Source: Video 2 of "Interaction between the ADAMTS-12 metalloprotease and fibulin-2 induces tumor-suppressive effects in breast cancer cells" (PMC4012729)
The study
The authors ask what two secreted proteins, the matrix protein fibulin-2 and the metalloprotease ADAMTS-12, do alone or together in human breast cancer cell lines, testing invasion, migration, sphere formation and tumour growth.

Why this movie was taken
It belongs to a set of migration assays (Radius 24-well kit) comparing MCF-7 cells made to produce fibulin-2, ADAMTS-12, both, or neither (empty vector), in uncoated wells or wells coated with matrix proteins. The printed label reads MCF-7, fibulin-2, uncoated: cells stably producing fibulin-2 only, no coating. Single-panel grey transmitted-light time-lapse, no fluorescent marker. The assay measures how much of an initially cell-free area is covered by cells. MCF-7 results were scored at 24 h; no clock, frame interval or scale bar is visible in the frames shown, and the movie's exact span is not stated.

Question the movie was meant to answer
How do MCF-7 cells producing fibulin-2 migrate on an uncoated surface, and how much of the open area do they cover?

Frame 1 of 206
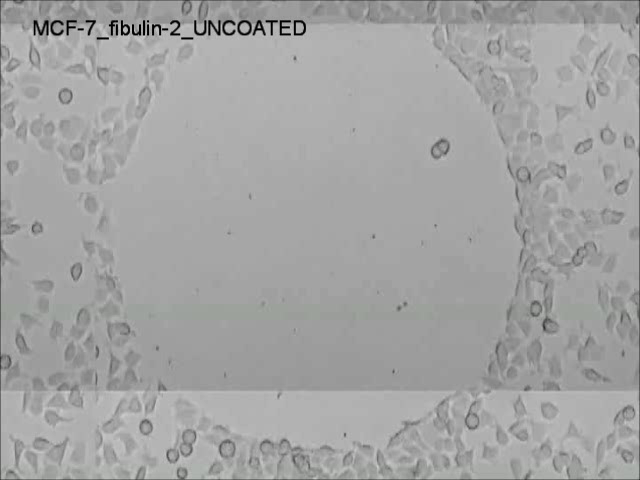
MCF-7 cells, an epithelial line from a luminal breast cancer, border a round patch of bare plastic that they can now colonise. In this type of assay a gel spot keeps cells from attaching and is then dissolved, so the gap opens without the scraping injury of a scratch wound. To close it, rim cells must extend lamellipodia, grip through integrins and pull, while E-cadherin junctions, which MCF-7 cells normally keep, tend to hold neighbours together as a sheet. Division can also add cells.

These cells secrete fibulin-2, which binds fibronectin and other matrix proteins. With no coating supplied, they must rely on serum proteins and matrix they deposit themselves, so the movie tests how far they advance under those conditions; fibulin-2's own effect needs the empty-vector comparison.

At the start the gap is roughly twenty cell widths across and almost empty. Along one flank, cells are packed and flattened along a smooth, curved margin, probably still moulded by the former gel edge, with no broad protrusions evident. The opposite flank is looser, and bare spaces among the cells behind it show that the layer is not confluent. Scattered round cells may be dividing or poorly attached; the rounded pair inside the gap could be either.

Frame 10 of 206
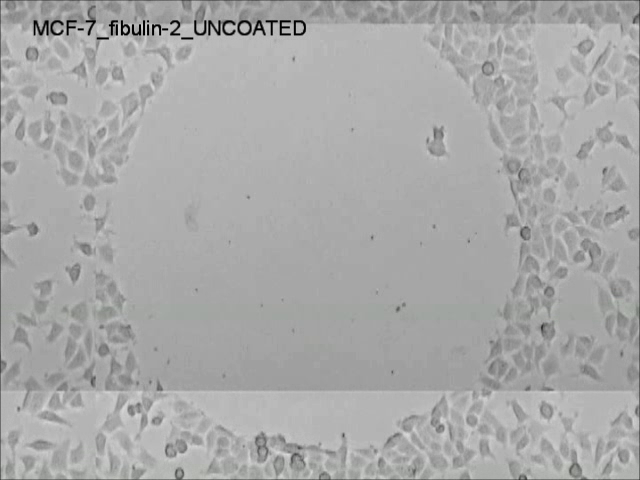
The layer is still settling onto the plastic rather than closing the gap. Along the packed flank, rim cells that began narrow and crowded have flattened into broader polygons with clearer borders, as expected when integrin contacts grow and cortical tension evens out across cell-cell junctions. The margin itself has barely moved. One rim cell on that flank has pushed out a pointed, several-armed front, but its neighbours have not followed it.

The rounded pair inside the gap has pressed into one ragged, two-lobed body: the lower lobe has begun to flatten and the upper one puts out short protrusions. These cells are now gripping the bare surface, so the exposed plastic can support adhesion, probably through adsorbed serum proteins and secreted matrix. This fits late attachment, although daughters respreading after division remain possible.

Some of the round cells were mitotic: one behind the packed rim and another behind the looser flank each became a close doublet within a few frames. Division is therefore adding cells behind the edge, but has not yet visibly advanced it.

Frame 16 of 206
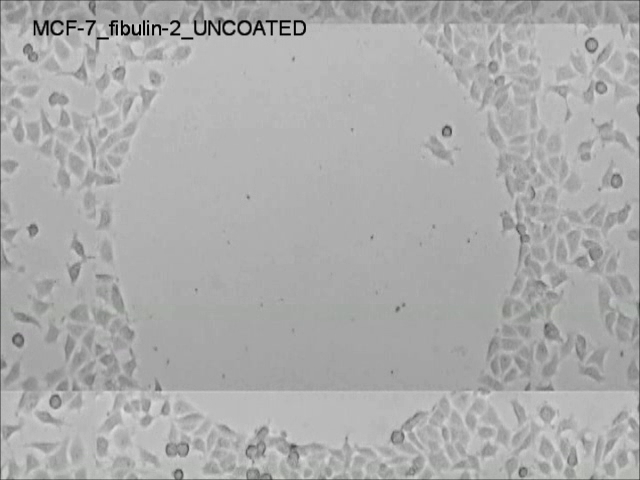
Division is changing the rim more than migration is. On the packed flank, two round cells at or just behind the margin have split into close doublets. The pair on the margin lies along the edge rather than pointing into the gap, so those daughters add cells to the border without pushing it forward. Farther back, spread, angular cells have rounded up, as expected when cells dismantle focal adhesions and stiffen their cortex for mitosis. At least some rounding is therefore not failed attachment.

The margin still holds nearly the same line. The lone rim cell with the pointed front remains ahead of its neighbours without drawing them along, probably because junctions and weak traction restrain the sheet.

The body inside the gap has come apart. Its lower part has elongated and extended several protrusions; the upper cell briefly flattened, then rounded again beside it. That upper cell may be entering mitosis or losing its grip; only what follows can tell.

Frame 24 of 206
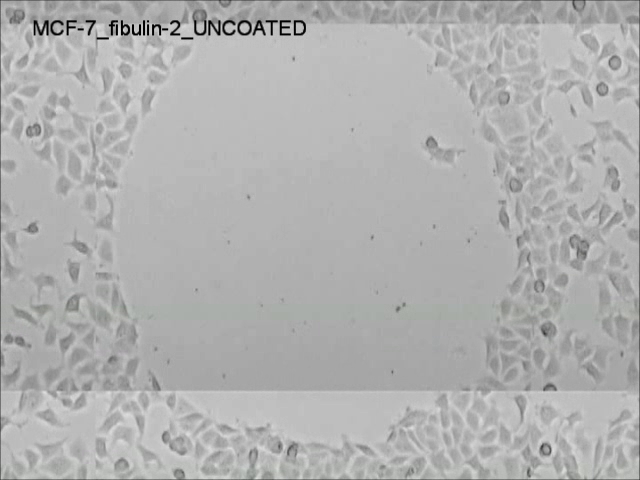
Proliferation continues while the layer creeps forward by only a fraction of a cell width. Behind the packed rim, a cell that had stayed round for several frames has split into a close doublet, and so have two behind the looser flank. This delay followed by splitting fits a cell held in mitosis until its chromosomes align. Two more cells have just rounded up at or near the packed margin. The earlier marginal doublet has flattened in place, so those daughters have rejoined the border without shifting it.

The lone rim cell has lost its lead: it withdrew its several-armed front and narrowed into a spindle lying along the edge. Its protrusions probably never matured into stable, traction-bearing adhesions, so sparse matrix may limit it as much as junctional restraint.

Inside the gap, the rounded cell did not divide. It moved against its elongated neighbour and put out short protrusions, which weakens the mitosis reading and favours temporary loss of grip. The group has barely travelled, perhaps because mutual adhesion competes with traction on the plastic.

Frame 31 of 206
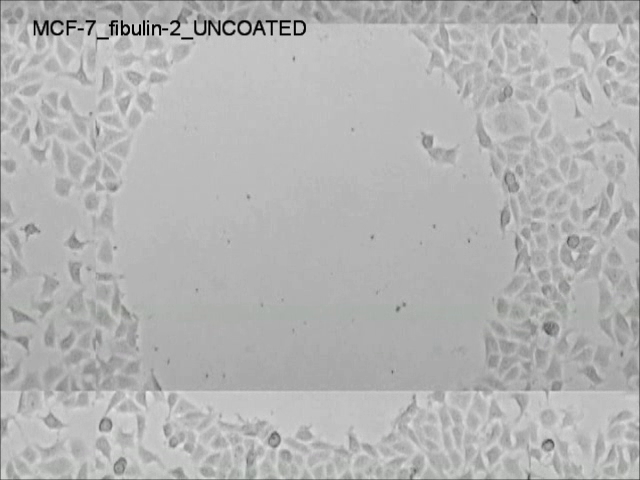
Cells are dividing along the packed rim while the border edges inward too slowly to see from one frame to the next. The rim cell that had just rounded up stayed spherical for several frames, then split into a doublet lying along the margin, as the earlier marginal pair did. In other cultured cells, retraction of the cell edge at rounding predicts the spindle axis and retraction fibres help set it [PMC4910015]. A rim cell stretched along the border, with little grip on the bare side, would probably place its daughters along it too. Two such cases are suggestive, not proof.

Another round cell just behind the rim has also split, as have two farther back, and several older doublets have flattened, so daughters regain adhesion within a few frames.

Beside one unusually large, flat cell, possibly polyploid, a rim cell has narrowed into a spindle along the edge. The former leader remains similarly aligned, consistent with tension along the margin. Since the start, the packed rim and the gap's lower border have gained roughly half a cell width, mostly as flattened cells spread. The group inside the gap still holds together and barely travels.

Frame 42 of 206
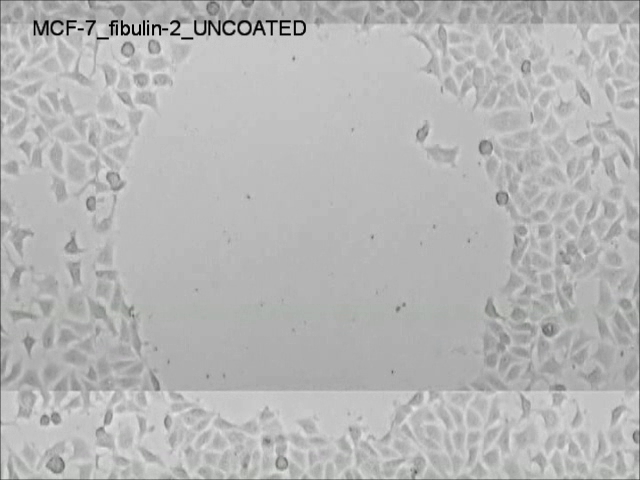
Mitosis, not migration, still dominates the packed rim, and it changes how I read the aligned cells there. The spindle beside the large flat cell and another spindle lying along the margin, probably the former leader, both pulled in and became smooth spheres, one after the other. Neither has split yet, so mitosis is likely but unconfirmed. My earlier appeal to weak adhesion and edge tension to explain their narrowing now looks less certain, because some of it may have been adhesion disassembly before mitosis.

The previous marginal doublet flattened back into the border within a few frames. Behind it, one round cell divided, then a close neighbour rounded and also divided, while other cells rounded along the looser flank. One sphere in the packed layer has persisted without splitting; it may be delayed in mitosis or dying.

The packed rim beside these spheres holds its line, while the lower packed rim and the gap's lower border have gained about a third of a cell width. The contact between the two visibly separate parts of the gap group has thinned, perhaps broken, without either travelling far.

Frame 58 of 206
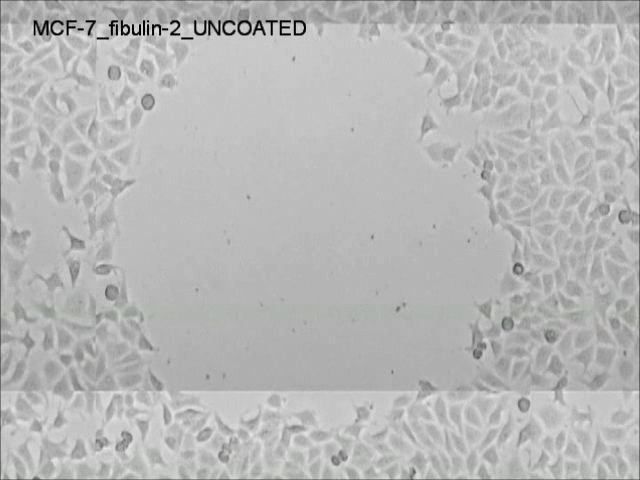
Division keeps filling the rim, and spreading cells nudge it forward in places. Of the two marginal spheres, the lower split along the edge and flattened within a few frames, confirming mitosis. The upper shrank and respread without a clear doublet, so its division remains unproven. Its neighbour then rounded and split, as did another rim cell farther along, both roughly parallel to the border. That strengthens the case for edge-aligned division.

Cells at the upper part of the packed rim have spread toward the gap group until they almost touch its broader member. The narrower gap cell has widened into a triangle, so its grip has improved with little travel. On the looser flank, a cell beside a former round pair now extends a point into the gap. Along most of the border these advances are under one cell width, probably local respreading rather than coordinated traction.

The persistent sphere in the packed layer still has not split, making arrest or death likelier than a brief mitotic delay.

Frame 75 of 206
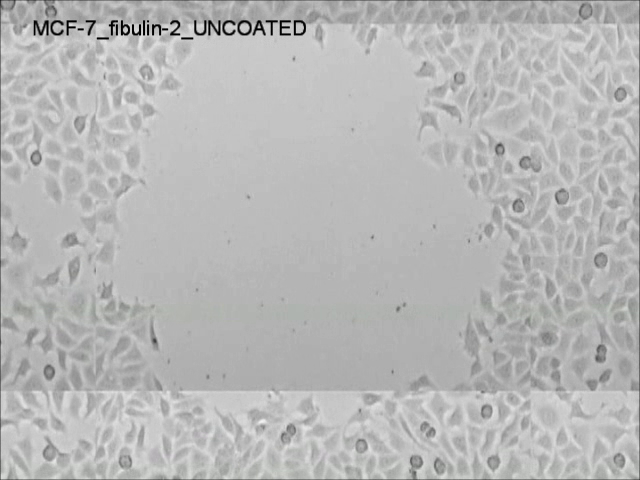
The packed layer keeps dividing while its rim gains only slivers of ground. Most spheres behind the packed rim follow the mitotic course: two near the edge had split and begun respreading within a few frames, and two deeper ones stayed round longer, then became doublets almost together. More cells have since rounded in that layer, so its growth has not visibly slowed. On the looser flank, two spheres at or near the edge split and flattened with little advance.

The persistent sphere I suspected of arrest or death has broadened and lost contrast without a visible division. That could be mitotic slippage, in which a cell leaves mitosis undivided and polyploid, though a dying cell could also flatten.

The marginal doublet has respread into elongated cells along the lower packed rim, which edges forward by less than a cell width. Higher up, the broad member of the gap group shows a sharp border down its middle, which appeared without any rounding. It is therefore probably two closely joined cells rather than one that has just divided. This pair now abuts the sheet, so the margin has gained ground partly by incorporating it; the narrower companion sends out arms but barely travels.

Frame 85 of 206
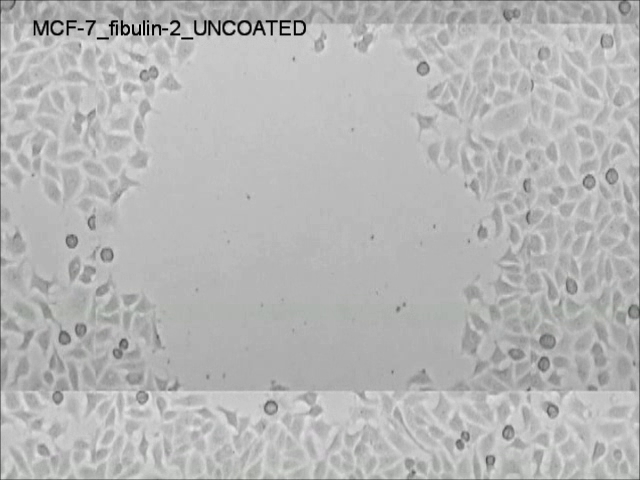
Mitosis is now temporarily undoing some of the ground the edge cells had gained. An angular, spread cell at the upper packed rim has withdrawn its points and become a smooth sphere, and on the looser flank an armed cell and a flat edge cell have done the same. None has split yet, but if they are entering mitosis, dismantling their adhesions would cost the front traction until daughters respread.

Elsewhere that cycle completes quickly. Two spheres on the looser flank have just become doublets, while another cell there rounded, split and was already elongating into daughters. Along the lower packed rim, one cell has crept into the gap by less than its own width and holds that position, without pulling neighbours forward.

The broad, grainy cell in the packed layer, probably the former persistent sphere, has contracted again into a dark, round body. That weakens my slippage reading; delayed mitosis or death remains possible.

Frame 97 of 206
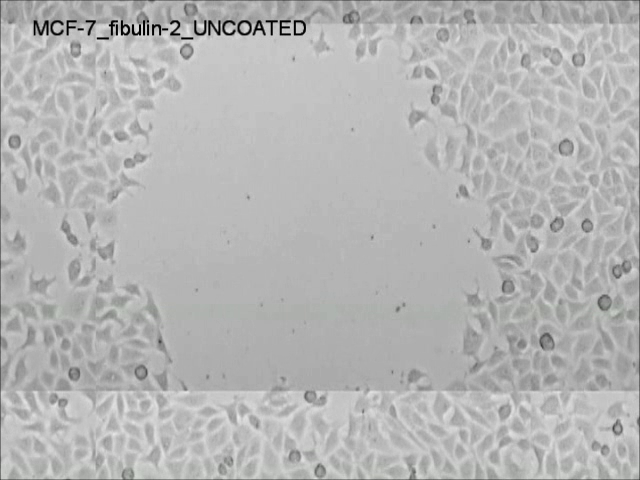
Mitosis at the edge is proving a temporary loss of grip: the three edge cells that had rounded have divided, and their daughters are taking hold again. At the upper packed rim, the sphere split first and its daughters spread. A neighbour then rounded, stayed spherical for several frames and has just formed a doublet stacked along the margin, another edge-aligned division. On the looser flank, two spheres split almost together and their daughters already extend points; two cells farther along that edge followed.

The gap still shrinks slightly, by about four per cent of its starting area, mostly along its lower border and lower flanks, so recovered footholds slightly more than replace those lost. One packed-rim cell has extended a long, thin process into the gap, yet its body barely follows, so protrusion alone is not producing sustained traction. Another rim cell has meanwhile rounded up.

The large, dark sphere in the packed layer remains undivided while close neighbours complete division, so local conditions are unlikely to explain its delay. Arrest, an abnormally large mitotic cell or death all remain possible.

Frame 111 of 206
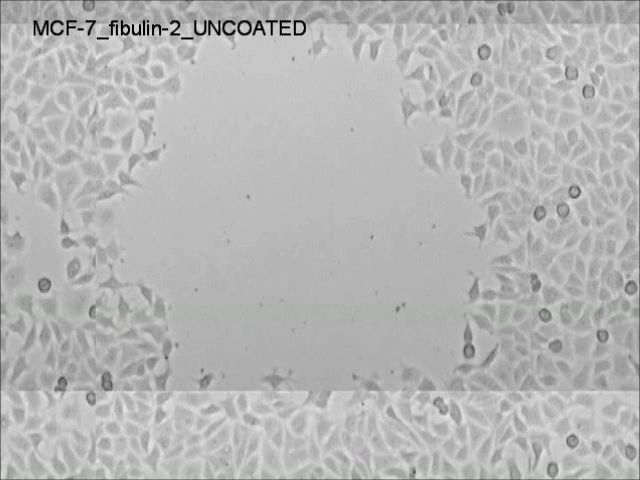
Division still governs the packed rim, but it is less uniformly edge-aligned than my earlier notes suggested. A cell just behind the margin split with its daughters side by side along the gap-facing direction, and they soon flattened and elongated without opening a clear lead. Two other rim cells did form doublets stacked along the border. One had been a broad, flat edge cell; rounding pulled it away from the sheet and opened a bare pocket behind it, so mitotic contraction cost the layer both grip and contact. One of its daughters is already stretching into a spindle.

Daughters on the looser flank now point into the gap, and several armed cells have emerged from its lower border, a small advance by individuals rather than a sheet.

The large, dark body in the packed layer elongated and then gave a very unequal pair: a small body that soon lost contrast beside it, and a smaller dark sphere that stayed round. That fits a late, abnormal division after prolonged arrest, though shedding of a fragment by a dying cell is also possible. Another large sphere in that layer split evenly.

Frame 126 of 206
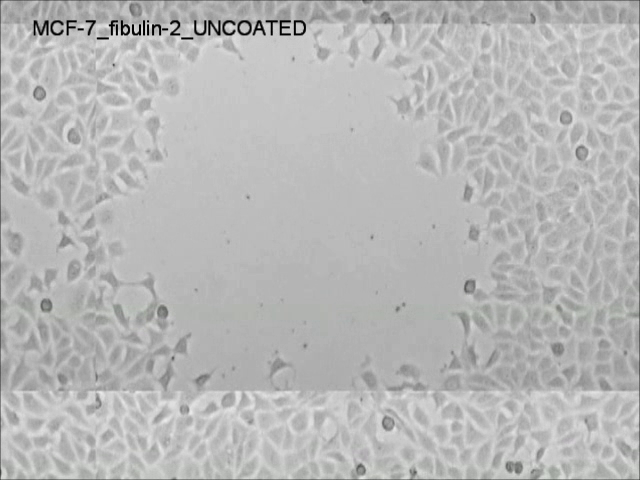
The packed layer has passed through a cluster of divisions, and fewer cells there are now rounded. Most earlier spheres have cleared, with several seen splitting before their daughters flattened into the sheet. Loose cell-cycle synchrony or crowding could explain the lull, but one count cannot separate them. The dark sphere left by the unequal split has neither divided nor flattened, fitting arrest or death rather than normal recovery from mitosis.

Those added cells come with less than half a cell width of outward movement at the packed rim. The marginal doublet has respread, narrowing the bare pocket that rounding had opened. Nearby, an armed rim cell pulled in and left thin retraction fibres without dividing, so loss of grip there need not be mitotic. Another armed rim cell has just become a sphere, its fate still open.

On the looser flank, neighbouring cells stretch arms around a bare patch, joined by a thin bridge, so contact persists despite incomplete coverage. A lower-border cell has crept slightly inward, again advancing alone.

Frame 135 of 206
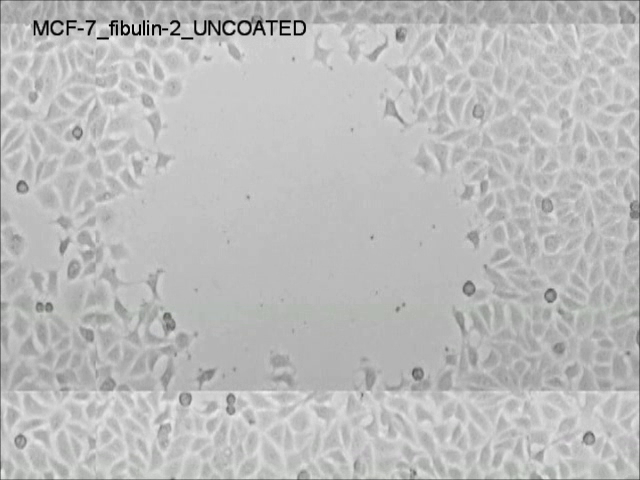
Division in the packed layer has resumed, so the lull in my last note was brief and gives little support to synchrony or crowding. The two upper spheres there split and their daughters flattened within a few frames. A cell just behind the rim also rounded, divided and respread, while others farther back have newly rounded. The dark, undivided sphere remains the exception, still fitting arrest or death.

The rim cell that left retraction fibres re-extended arms toward the gap without dividing, so its grip loss was reversible and apparently not mitotic. Its neighbour down the margin has stayed spherical throughout, and a broad cell at the gap's lower border has just contracted into a sphere; neither has split.

On the looser flank, the edge sphere formed a doublet lying along the border. One armed cell there crept slightly inward, and a cell at the upper packed rim stretched into a spindle, loosely tied to the sheet. These single-cell gains still leave the gap largely open, with traction repeatedly lost and rebuilt rather than coordinated.

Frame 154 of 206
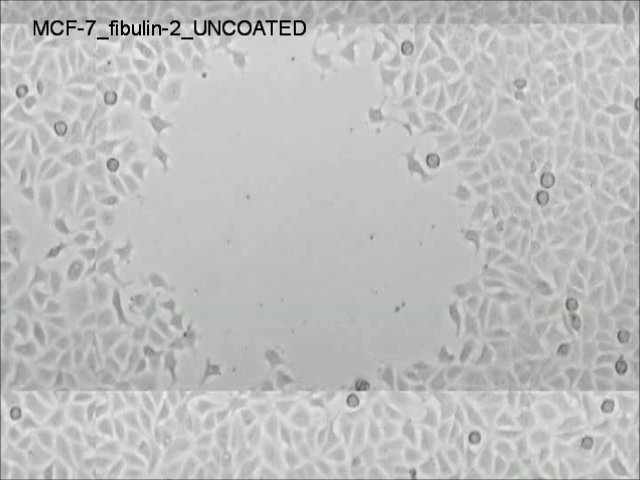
Division comes in a local burst behind the packed rim, yet the border gains little. Three close neighbours there rounded, split within a few frames of one another and flattened quickly. Their doublets lay along, across and oblique to the margin, so division orientation just behind the edge is mixed, perhaps because spread contacts surround these cells.

The rim sphere left undecided split along the border, and the lower-border sphere split too. Both pairs flattened into the margin, restoring footholds more than extending them.

Mitotic timing varies: another sphere stayed round while those neighbours finished, and the full-sized sphere now touching it is a newly rounded neighbour, not a daughter. A dark sphere farther down flattened with no clear doublet, so slippage or an obscured division is possible. The small dark body nearby remains undivided.

The spindle at the upper rim has moved inward by roughly a cell width on short arms, leaving bare plastic behind it. Just below, a rim cell has rounded beside a spread neighbour, so traction is again being surrendered locally.

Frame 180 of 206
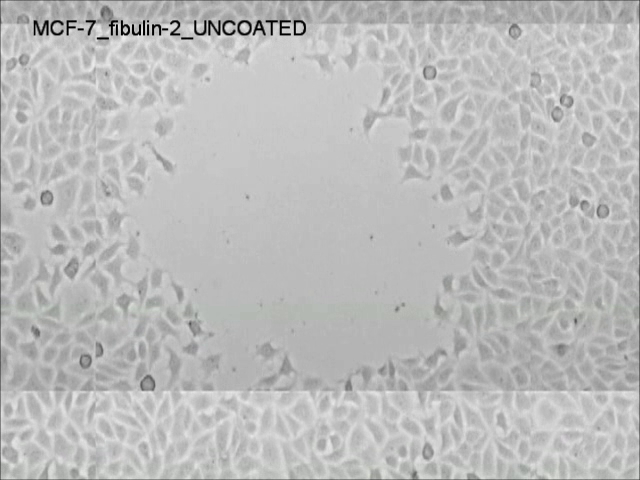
Edge cells are now turning division into a modest, patchy advance. At the upper packed rim, the rounded cell split and its daughters flattened toward the sheet. Its spread neighbour then rounded, divided along the margin, and one of its daughters now points into the gap. Grip lost in sequence was therefore rebuilt, leaving a more continuous border where two cells had stood. The nearby spindle has broadened and keeps an arm to cells catching up behind it, so it no longer advances alone.

The lower packed rim and the gap's lower border have moved inward by up to about a cell width, through spread and armed cells that probably combine daughter crowding with individual traction. About half of the starting gap is still bare.

Deeper in that layer, both touching spheres divided, the second well after the first, so prolonged rounding can still end in division. On the looser flank, by contrast, a cell darkened, rounded and shrank to a small irregular body without forming a doublet, probably dying.

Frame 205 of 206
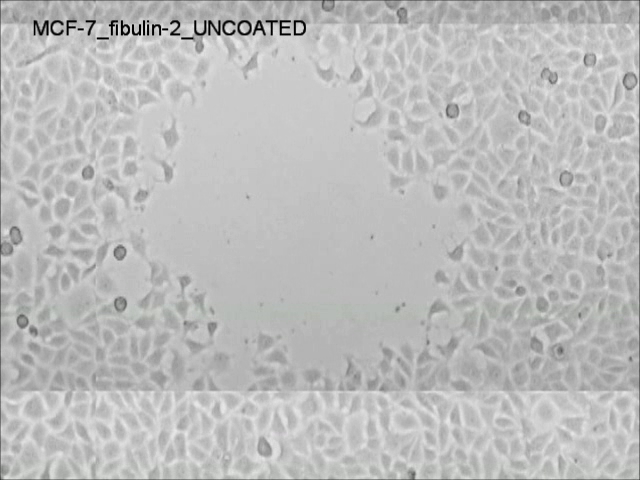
The layer is still closing the gap as the movie ends, although its edge cells keep alternating between spreading and mitotic release. On the looser flank, one edge sphere split along the border and its daughters flattened. A bare patch then opened behind them, and two cells beside it have rounded, so contact and grip are being lost again. Farther back, three spheres, one unusually large, became doublets and respread, so proliferation has not visibly slowed.

The upper packed rim and the gap's lower border have crept inward by about a cell width. A new bare pocket sits behind the upper edge, so these gains are not compact filling. The shrunken body on the looser flank never recovered, supporting death.

On uncoated plastic, these fibulin-2 producers have now covered slightly over half of the starting gap, the border having advanced about two cell widths on most of the looser flank and four to six along the packed flank. Small steps, each under a cell width, have added up. Division clearly fills the sheet behind the edge, but how much of the advance comes from added cells and how much from crawling cannot be read from these frames. Whether fibulin-2 slows, helps or leaves migration unchanged needs the empty-vector comparison.

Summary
MCF-7 cells closed the gap slowly and steadily by combining sheet growth, post-mitotic spreading and short individual advances. At frame 1 the layer was sparse and bordered a nearly empty gap. By frame 31 cells had flattened into polygons, a small group inside the gap had gripped the bare plastic, and the packed rim had crept about half a cell width inward. Round cells repeatedly became doublets and respread, so division supplied cells throughout.

Edge cells extended pointed arms but often withdrew them, especially when rounding for mitosis (around frame 85). Daughters usually regained the foothold, and the border absorbed the gap cells. By frame 126 the layer was much denser, with armed cells emerging around the rim.

Each step was under a cell width, yet they added up: by frame 205 the packed rim and lower border had advanced about four to six cell widths, and most of the looser flank about two. Bare area fell almost linearly, with no clear slowing. Weak coordination is my inference from the ragged, intermittent front. Times are frame numbers only; every third frame nearly repeats the one before, so the file holds about 137 distinct time points.

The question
Answered for coverage, partly for migration. Fibulin-2-producing MCF-7 cells advance on uncoated plastic as a ragged, loosely connected border. They cover about a tenth of the visible starting gap at frame 31, a quarter at 85, a third at 126 and 53–57% at 205. Image seams make these figures approximate.

Measured identically, the companion uncoated wells end at about 54% for empty vector, 48% for cells producing both proteins and 42% for ADAMTS-12 alone. Fibulin-2 alone therefore shows no clear difference from control. There is only one well of each; the control gap began with islands of cells, and debris lies in the ADAMTS-12 gap, so the smaller differences are not evidence of an effect.

The movie cannot separate migration from proliferation, which was plentiful, or identify the 24 h point.

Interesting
1. Edge cells rounding for mitosis repeatedly surrendered ground or contact (frames 85, 111), then daughters respread. Division might thus both feed and interrupt advance. The sequence is clear; its net effect is unknown, though overall closure stayed steady. Block division with thymidine or aphidicolin, checking for toxicity, and compare closure.

2. Several rim divisions placed daughters along the border (frames 31, 97), whereas those just behind it were mixed. Adhesion geometry, known to orient spindles in other cultured cells [PMC4910015], or edge tension may be responsible. Confidence is moderate because the sample is small and unrandomised. Label chromosomes and tubulin, measure angles against the margin, then use micropatterns or mild myosin inhibition.

3. An unusually large, flat cell, probably the same one, lies near the rim at frame 31 and in almost the same place at frame 205, now several cells behind the border. The sheet there may extend by adding or rearranging cells ahead of it, including the absorbed gap cells, rather than sliding as a block. Confidence is moderate. Track labelled nuclei and lineages; DNA content would test polyploidy.

4. One sphere in the packed layer stayed round or dark from about frame 24, flattened partly, contracted again, and near frame 100 gave a very unequal pair whose darker part never respread. Abnormal mitosis or slow death could explain it; chromosome and caspase labels would tell.

